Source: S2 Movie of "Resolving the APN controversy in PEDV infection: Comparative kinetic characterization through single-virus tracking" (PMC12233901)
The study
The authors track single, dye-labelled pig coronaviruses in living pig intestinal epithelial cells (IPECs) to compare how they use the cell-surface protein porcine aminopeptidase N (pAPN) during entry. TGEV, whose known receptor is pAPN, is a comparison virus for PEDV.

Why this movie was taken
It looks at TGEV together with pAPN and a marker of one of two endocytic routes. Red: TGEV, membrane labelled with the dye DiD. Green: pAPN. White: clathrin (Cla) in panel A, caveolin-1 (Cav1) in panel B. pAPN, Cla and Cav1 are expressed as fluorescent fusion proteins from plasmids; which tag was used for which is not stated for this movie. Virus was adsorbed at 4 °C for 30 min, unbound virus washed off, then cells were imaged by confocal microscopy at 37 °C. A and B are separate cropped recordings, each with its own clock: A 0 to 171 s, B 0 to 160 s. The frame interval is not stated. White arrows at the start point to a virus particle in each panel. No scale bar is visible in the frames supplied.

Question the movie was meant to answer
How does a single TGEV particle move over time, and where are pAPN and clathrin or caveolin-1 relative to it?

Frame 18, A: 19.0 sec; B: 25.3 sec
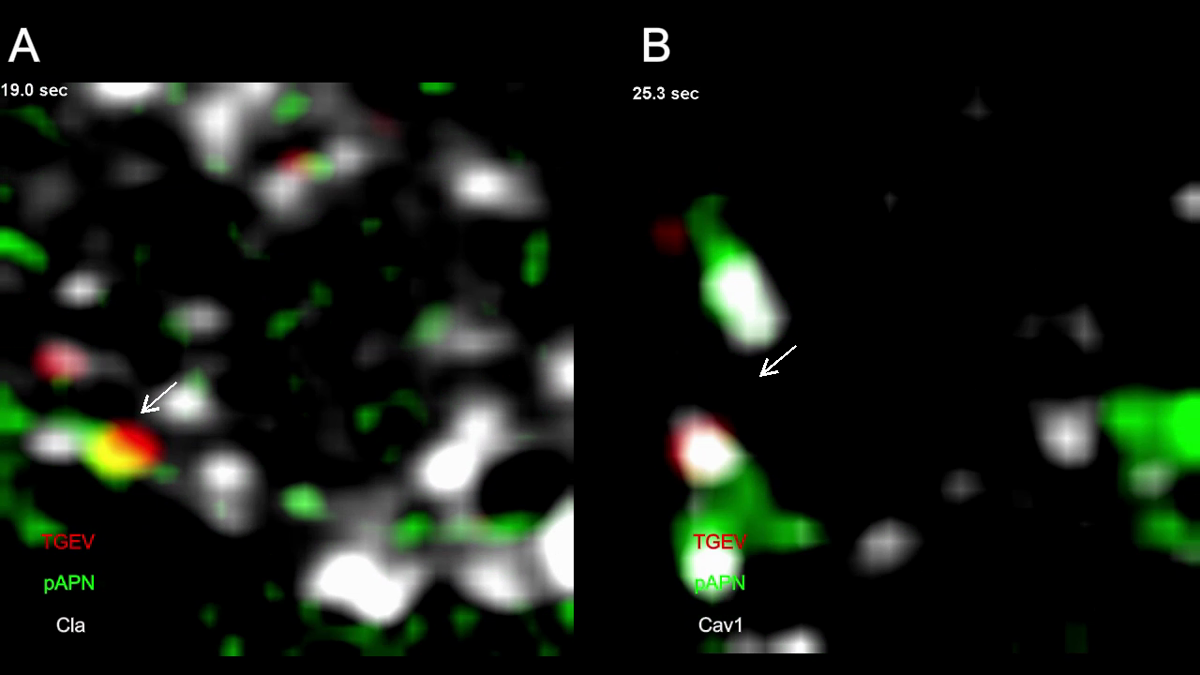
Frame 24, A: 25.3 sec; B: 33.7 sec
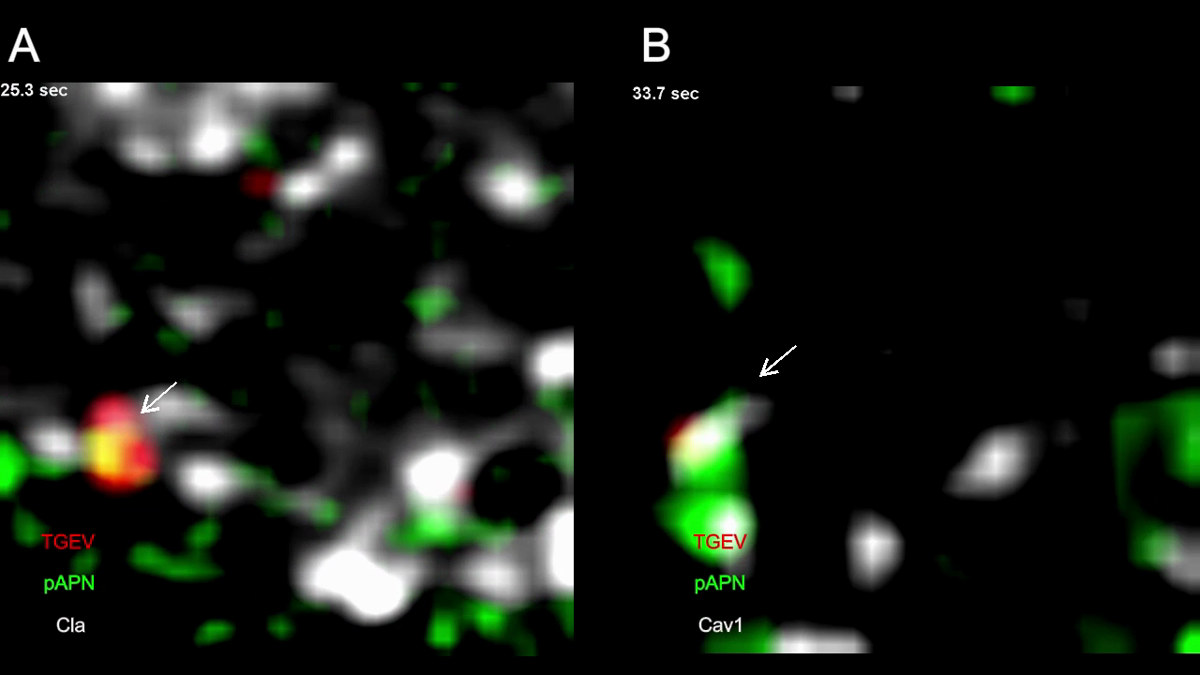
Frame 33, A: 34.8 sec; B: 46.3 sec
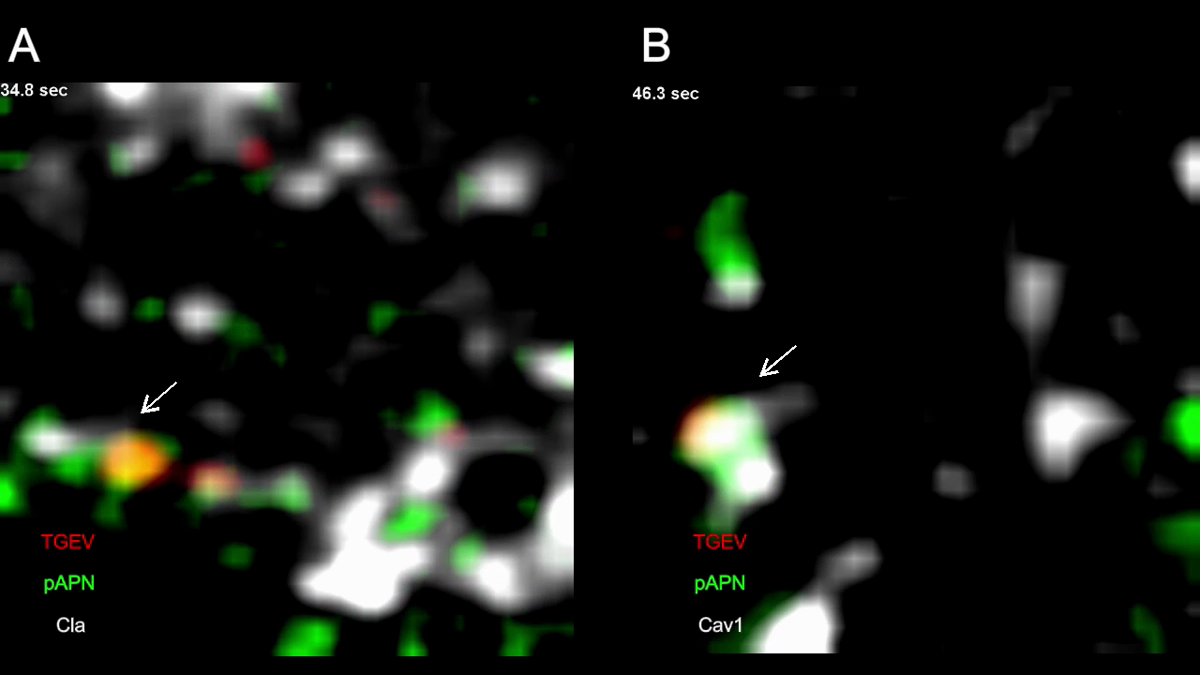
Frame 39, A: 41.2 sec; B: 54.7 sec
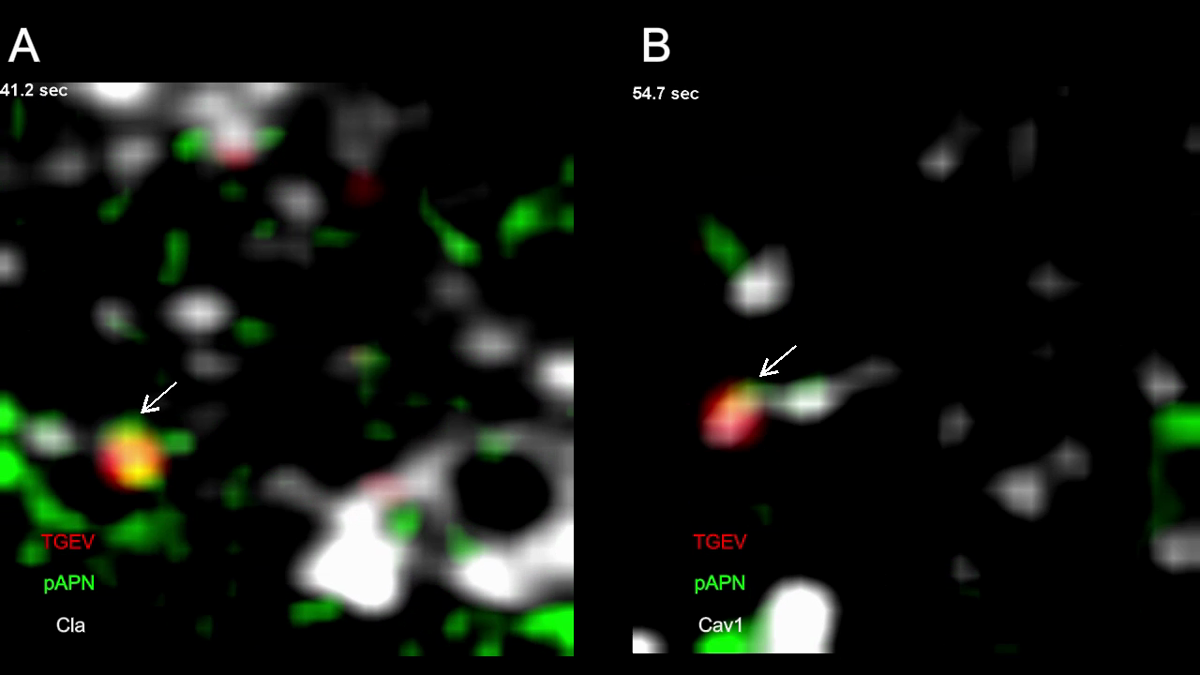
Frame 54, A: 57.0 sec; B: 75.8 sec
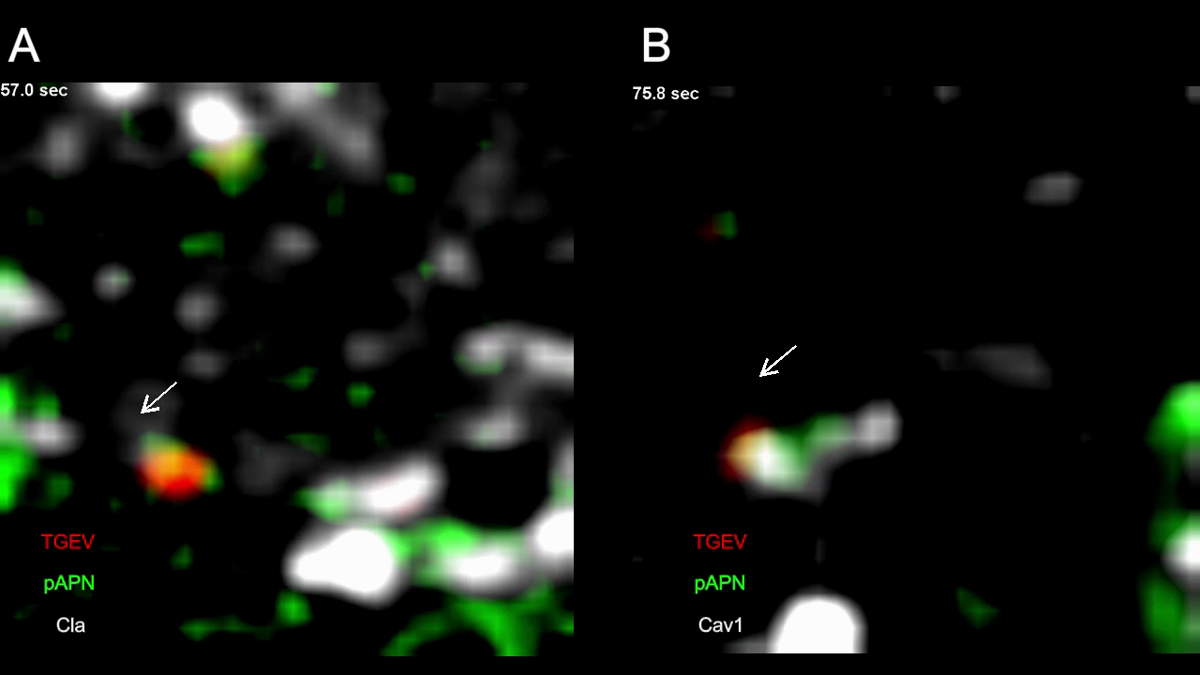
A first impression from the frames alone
A fast-arriving virion stops beside strong clathrin for about 47 s, gathers pAPN, and disappears: an overlooked candidate for clathrin uptake. Seen: the notes follow this virion only to 25 s. A DiD spot stays within about half a spot-width of one place beside bright clathrin from about 25 to 66.5 s, after arriving by 19.0 s. pAPN overlap is clear at 57.0 s and extends as a tail at 63.3 s. The spot is not visible at 72.8 or 76.0 s. Established: the notes quote pit lifetimes of 62 ± 16 s in other cells and 57 ± 28 s of clathrin association in productive PEDV uptake. Inference: arrest, receptor gathering and loss from the focal plane on that time scale is what uptake would look like. It fits better than anything the marked virion does. Clathrin is dense there, so overlap could be chance, and the arrival was linked across large steps.

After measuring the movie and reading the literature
A paused virus particle near clathrin, fate unknown
One faint coronavirus particle lingers for about 44 seconds near a bright clathrin patch, with flickering receptor signal, and then vanishes between two time points, but these images cannot tell whether the cell took it up.

The tests that would show uptake (depth, surface removal, clathrin block) cannot be run on these frames, and the one that could, whether pAPN builds up, came out against the claim. What follows concerns one particle.

The particle is real: a dye spot in 15 of 15 time points from 25.3 to 69.7 s, recovered by an automatic linker. It does not hold one place. It strays up to 0.9 of its width, shifts 57 px in all, and stays within half a width only from 41 to 66 s. Its fast arrival rests on two jumps of 150-185 px, with another faint spot nearer.

Receptor overlap is above chance: none of 1,076 shifted tracks matches it. But it blinks on and off without a trend, as at the marked virion. 'Associated with pAPN' stands; 'gathers pAPN' does not.

Clathrin evidence is mixed. The spot lies a mean 37 px from the nearest clathrin peak, against 46 px for random places; 6.6% of random sets are as close. The same measure on the paper's SADS-CoV clathrin example gives 41 px against 79, with 0 of 300 as close. So the measure detects a real case, and an offset of this size does not exclude association, since subtracting white pushes the dye centre outward. The neighbouring patch brightens and fades during the stay, something 5-11% of samples of the strip also do. Clathrin was as strong there before the particle came and remained for two time points after it went.

The loss is sharp: brightest at 69.7 s, absent at 72.8 s. White does not hide it, and the marked virion keeps its brightness, so bleaching and field-wide focus change are excluded. The particle was 61 px inside the crop, and none of its 14 dwell steps exceeded 22 px, so a sideways exit is unlikely. Movement in depth is the likely cause, but that is inferred, and uptake, detachment and simple defocus would look alike. In S1 A, a faint site falls to background and returns repeatedly.

The paper does not show this particle: Fig 4Q skips these times and Fig 4S-U follow the circled virion. Its own SADS-CoV example loses clathrin and then visibly runs (S5 Fig); this particle has no visible run. The nearest known result is DiD-PEDV, with clathrin for 56.9 +/- 27.5 s before acceleration (PMC8092227); dengue colocalises for 83 s. What remains new is one more unmarked particle of unknown fate. I give lingering and leaving view 60%, clathrin uptake 25%. The uncropped raw z-stack, if kept, is the next step.

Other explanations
(1) Clathrin uptake of this particle, about 25%. For: clathrin patch high at 41-60 s, lower at 63-70 s, DiD gone at 72.8 s, the order described for PEDV (clathrin lost, then acceleration); 44 s lies within 56.9 +/- 27.5 s; the SADS control has a similar apparent offset. Against: clathrin equally strong before arrival, and still present at 72.8-76.0 s (84, 56); chance not excluded; the paper's TGEV binding stage is 134 +/- 39 s followed by a visible run, absent here.
(2) Already inside the cell, pausing among internal clathrin structures, about 8%. For: if the arrival link holds, about 0.5-0.65 um/s, like the moving stage in S7. Against: link insecure.
(3) Sideways jump out of the crop, about 4%. It would need at least 61 px; the largest of 14 dwell steps is 22 px. Against my first version, which favoured this.
(4) Several particles handing over, about 3%. For: the 22-px step and other faint spots. Against: one continuous spot.
Rejected: bleaching, field-wide focus change, masking.

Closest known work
Nearest: PMC8092227 (opened, passages read): DiD-PEDV in Vero cells, slow binding, clathrin rise, clathrin loss, then fast movement; clathrin 56.9 +/- 27.5 s; 10 of 45 abortive. Same dye and time scale. Differs: clathrin gathers on the virion, which stays in view; other virus and cell; no receptor label. PMC2592694 (opened, passages read): DiD-dengue diffuses, joins a pre-existing pit (92%), 83 s colocalised. Same sequence; differs in virus and in showing later fusion. PMC12233901 (source, opened): a marked TGEV virion with pAPN and clathrin. PMC10134871 (search listing only): TGEV M protein, HSC70 and clathrin uptake. Left as new: only one more unmarked particle in an already published recording, with its fate unknown.

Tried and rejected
My own errors, now corrected: the crop top is y = 82, not 115, so the edge distance is 61 px, not 28, and the nearest-clathrin distance is 37 v 46, not 43 v 47. I first cited SADS-CoV beside clathrin as evidence that dwell is not specific to uptake; S5E shows it is the paper's own clathrin-uptake example, so it is now a positive control. Rejected: white masking at 72.8 s, bleaching, global focus; DiD bleed into pAPN (bright DiD at 31.7 and 34.8 s with little pAPN). White probably does dim DiD at 22.2 and 50.7 s (clathrin v DiD rho -0.72, p 0.003). Progressive pAPN gathering: no trend. Legend text was picked up in earlier tracker runs and masked in a check.

